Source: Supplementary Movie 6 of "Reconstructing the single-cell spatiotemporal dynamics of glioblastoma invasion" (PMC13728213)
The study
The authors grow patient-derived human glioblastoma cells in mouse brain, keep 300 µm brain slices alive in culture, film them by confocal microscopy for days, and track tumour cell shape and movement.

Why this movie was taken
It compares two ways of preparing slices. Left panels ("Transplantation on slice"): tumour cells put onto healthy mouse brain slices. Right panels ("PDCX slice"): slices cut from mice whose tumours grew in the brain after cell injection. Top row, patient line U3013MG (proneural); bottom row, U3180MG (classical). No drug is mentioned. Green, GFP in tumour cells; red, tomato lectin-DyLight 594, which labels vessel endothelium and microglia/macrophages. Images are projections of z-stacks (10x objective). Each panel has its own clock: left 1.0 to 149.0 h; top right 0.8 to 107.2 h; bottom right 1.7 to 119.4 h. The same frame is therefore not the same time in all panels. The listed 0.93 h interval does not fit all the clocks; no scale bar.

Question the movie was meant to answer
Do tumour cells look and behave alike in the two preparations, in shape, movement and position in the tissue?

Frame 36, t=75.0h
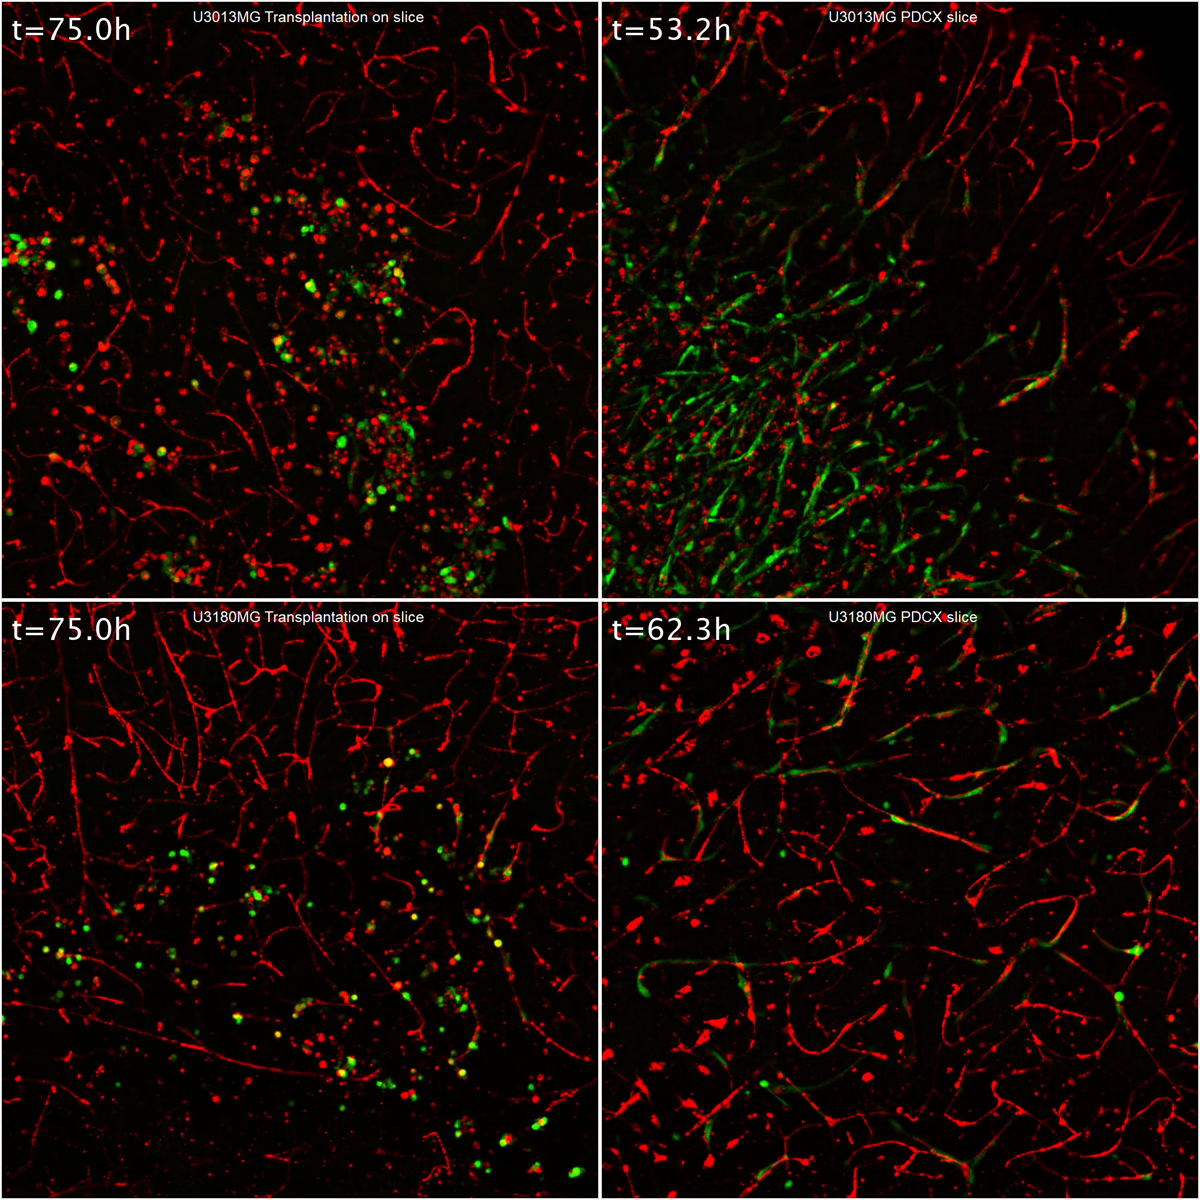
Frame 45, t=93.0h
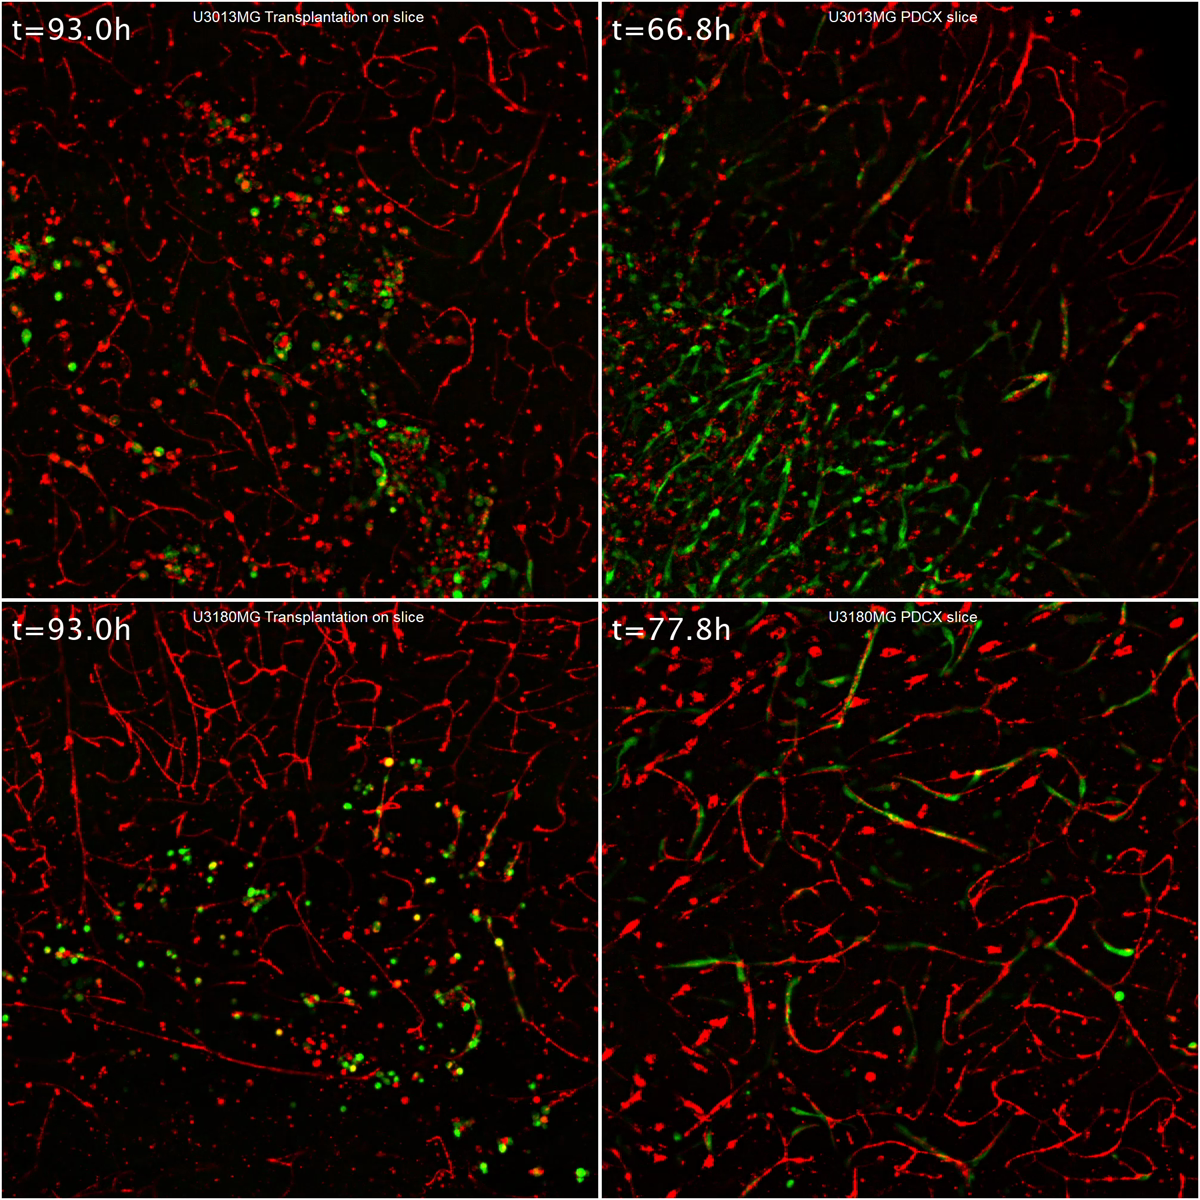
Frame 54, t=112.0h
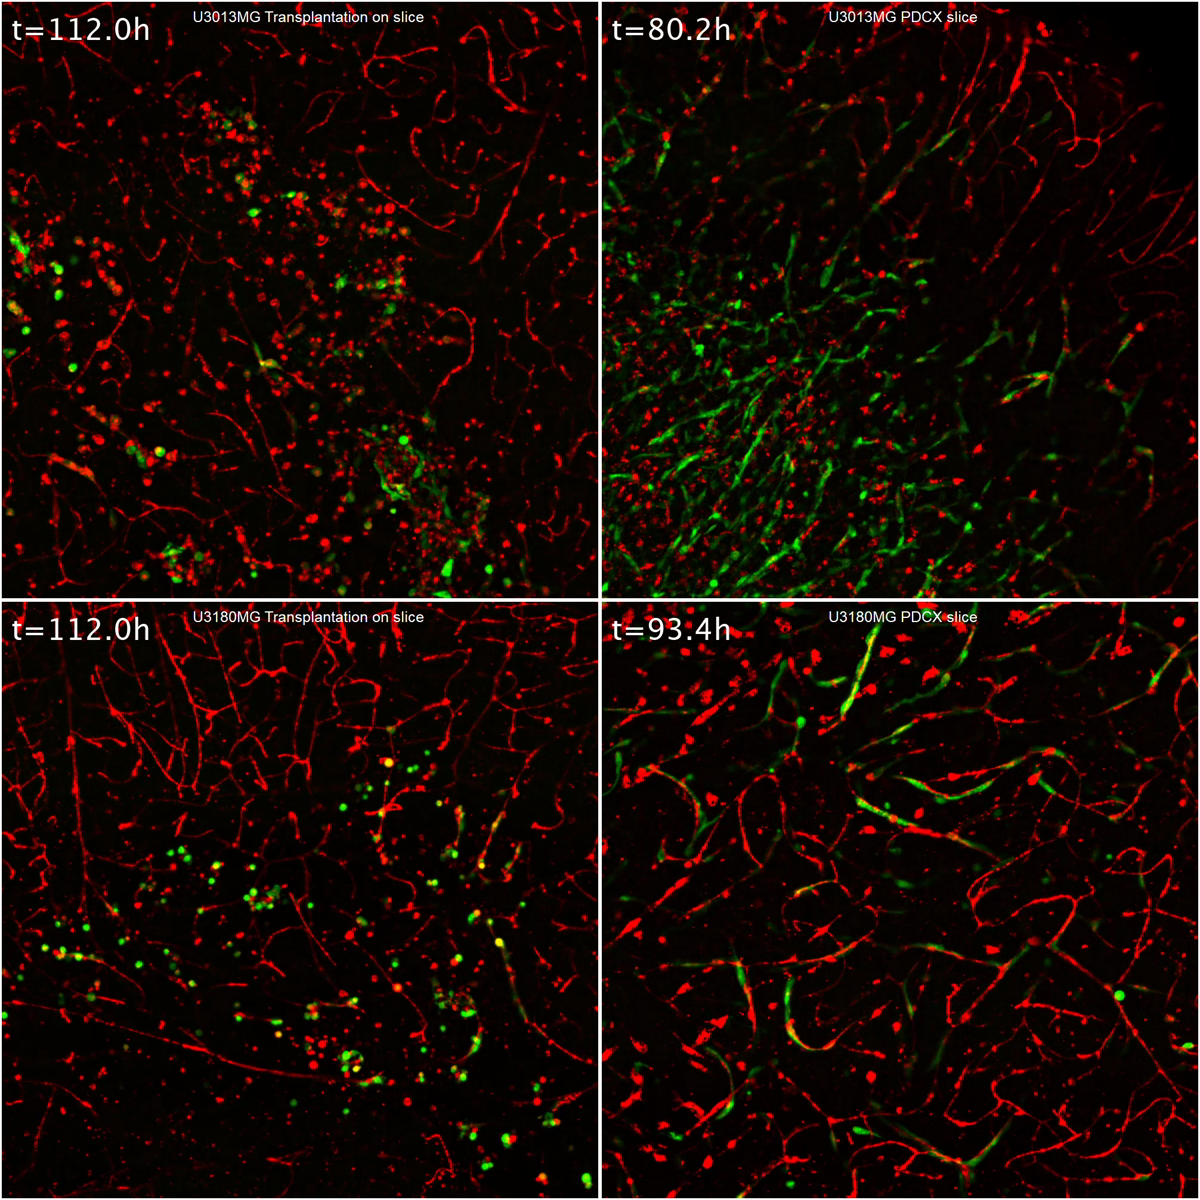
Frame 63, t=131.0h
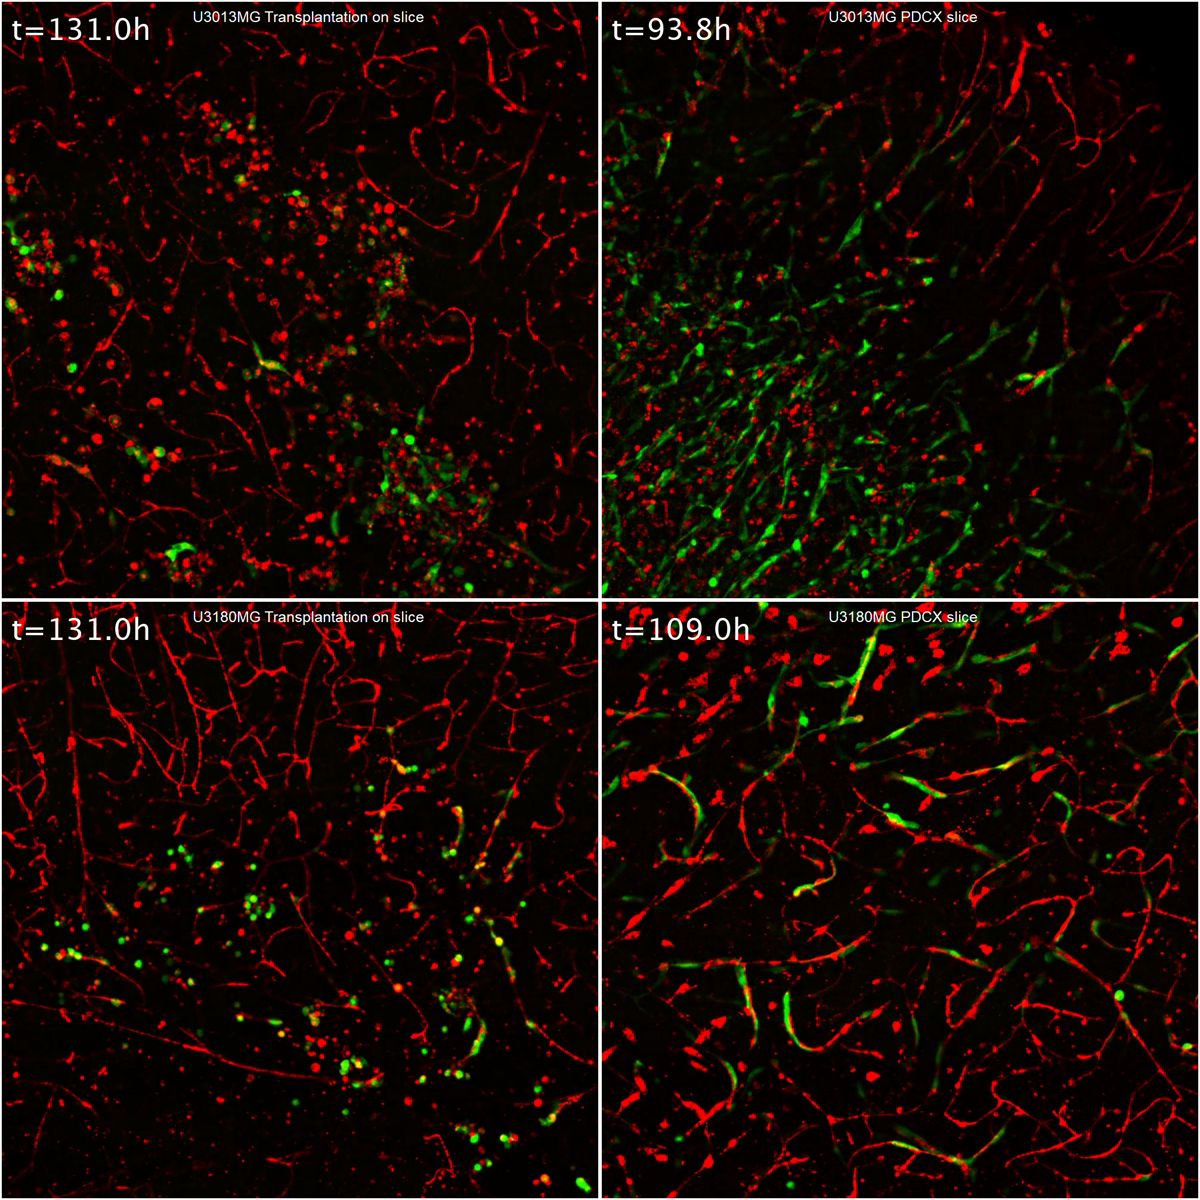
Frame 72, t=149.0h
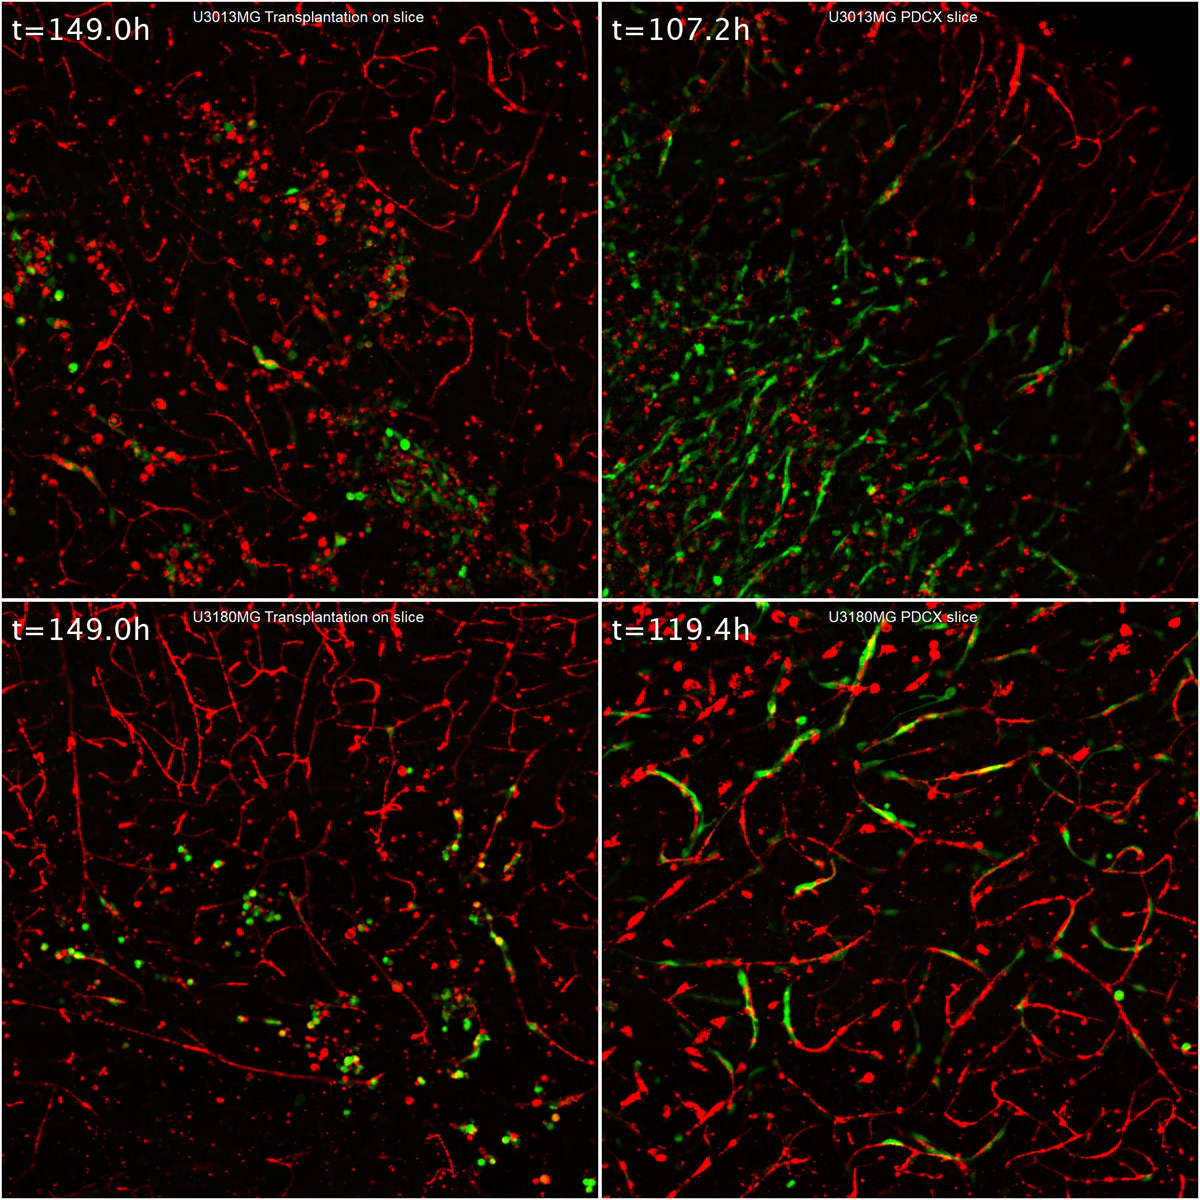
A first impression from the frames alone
Small clusters lose tumour signal while the largest aggregate keeps it. Seen: around 75-93 h the smaller clusters contain bright GFP-positive cells among lectin-positive bodies. By 110-149 h several of them, especially in the upper part of the slice, are mainly lectin-positive with little GFP, while the largest aggregate holds a branched GFP network. Inference: survival may depend on group size, through shared matrix, paracrine support or dilution of phagocyte attack. Emigration into the big aggregate, loss of focus or lower GFP expression could give the same result. A size threshold for engraftment would be a useful rule for slice transplantation.

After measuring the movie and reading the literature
Tumour patch size does not predict signal loss
In one film of human brain-tumour cells placed on a mouse brain slice, the biggest patch keeps its fluorescence while some of the next-biggest patches fade, but many of the smallest patches also keep theirs, so the film does not support a minimum patch size for survival.

The first reader saw that, on a healthy mouse brain slice seeded with U3013MG glioblastoma cells, small tumour clusters lose GFP between about 75 and 149 h while the largest aggregate keeps it, and suggested that survival depends on group size. Seeding at controlled sizes, single-cell tracking, a death dye and microglia depletion would be needed to test cause; none is available here.

The visible contrast is real but selective. Of nine territories, four lose more than 20% of their GFP (C keeps 0.39; B, E and D keep 0.70-0.77), and the lower-right aggregate territory keeps 1.01. Vessels stay registered and equally sharp, so gross focus loss is unlikely, though single cells could move in depth.

The size rule fails. The four smallest territories keep or gain signal (1.01-1.25), including one isolated cell. Automatic segmentation gives rho -0.11 to -0.20; hand-drawn territories give -0.62, p=0.075. Among 17 automatic groups, five of the six largest lose signal while six of the eleven smallest keep it, although three of those eleven nearly vanish. U3180MG shows no relation at three of four settings; the coarse fourth, with seven clusters, gives rho 0.86 in favour of a size rule. This is one slice per line.

The aggregate's size at 75 h may not be a starting condition. Before the reader's window, at about 45-62 h, GFP-positive cells just above it shift down onto it: the corridor empties from 48k to 17k while the panel as a whole brightens. Against a strong reading, the receiving zone gains 36%, no more than the panel-wide 34%, so its gain does not itself prove recruitment. Around 96-114 h it becomes continuous with the cluster below. I followed a group, not individual cells, in one aggregate.

Cluster C loses signal locally. One bright cell falls from 20.0k to 6.4k in one frame and 2.2k in the next, leaving green specks. I infer death, from one cell; a second candidate did not hold up, and most of C's loss happened earlier and is unexplained. A rounded bright cell becomes dimmer bodies, and some cells extend out of C. Lectin density does not predict retention, so attack by phagocytes is neither shown nor excluded.

The paper describes these transplants as rounder and less migratory, and Supplementary Fig. 16 plots speed, displacement and shape only. Coalescence of tumour aggregates is known in Matrigel, and cooperative growth in sparse glioblastoma culture. What remains is one ordinary-looking case in a brain slice, with no evidence for an engraftment size threshold.

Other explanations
(1) Size-dependent survival (shared matrix, paracrine support, dilution of phagocytes), about 8%. For: X1 keeps its GFP and forms a network; one coarse U3180MG setting (7 clusters, rho 0.86); cooperative growth at low density is known in glioblastoma culture. Against: the 4 smallest of 9 territories keep GFP; 5 of the 6 largest automatic groups lose it; rho zero or negative at all U3013MG settings and near zero at 3 of 4 U3180MG settings. (2) Phagocyte attack, about 12%. For: C is full of lectin-positive bodies and the fragmentation is beside them. Against: red density does not predict retention (rho -0.05 to 0.46, p at least 0.11), and the aggregate is itself full of lectin bodies; lectin does not separate a phagocyte from labelled debris. (3) Position in the slice, about 12%, can coexist. For: GFP above y=395 falls 439k to 284k, below it 350k to 360k; y-position reached p=0.02 in the same coarse U3180MG setting. Against: top cluster A keeps 1.18; y-position not significant in U3013MG (rho 0.09-0.26). (4) Focus, bleaching, GFP expression or display scaling, about 8%. For: projections cannot exclude single cells changing depth, and the display is scaled. Against: vessel sharpness is flat and nearby clusters diverge (0.39 against 1.01) in the same frames.

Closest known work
Nearest, PMC4366230 (opened): tumorigenic cells, including a glioblastoma-derived line, form aggregates that coalesce in 3D Matrigel through bridging cells. Same: small groups join a larger one. Differs: Matrigel and longer times, no brain tissue or microglia. Left as new: only that a similar joining appears once in a brain slice. PMC10483614 (opened): directional collective migration merges distant clusters in 3D gels in 6 of 30 lines; same coalescence, different matrix, and no glioblastoma result in the passages read. PMC5711030 (opened): U87 and GBM1 in sparse culture grow faster per cell as density rises at low density (weak Allee effect). Same: the group-benefit idea. Differs: 2D growth rate; this movie does not show it. PMC5894940 (opened): glioma stem cells engraft in adult slices for weeks; no cluster-size analysis in the passages read. PMC8923455, PMC4559422 (search openings only): theory of Allee effects in tumours.

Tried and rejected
A first segmentation was contaminated by the white panel border and discarded. Size rule tested in nine manual territories and four automatic settings per panel: not supported in U3013MG, absent in U3180MG except one coarse setting (7 clusters). Lectin density and y-position: not significant in U3013MG; y-position reached p=0.02 in the coarse U3180MG setting. Receiving-zone gain as evidence of recruitment: withdrawn, because it equals the panel-wide rise (+36% against +34%). A suspected rupture at frames 30-31: not counted as death (box signal 32k, 36k, 14k by frame 35, 22k at frame 36). Global focus loss, drift and repeated frames: not supported as explanations.

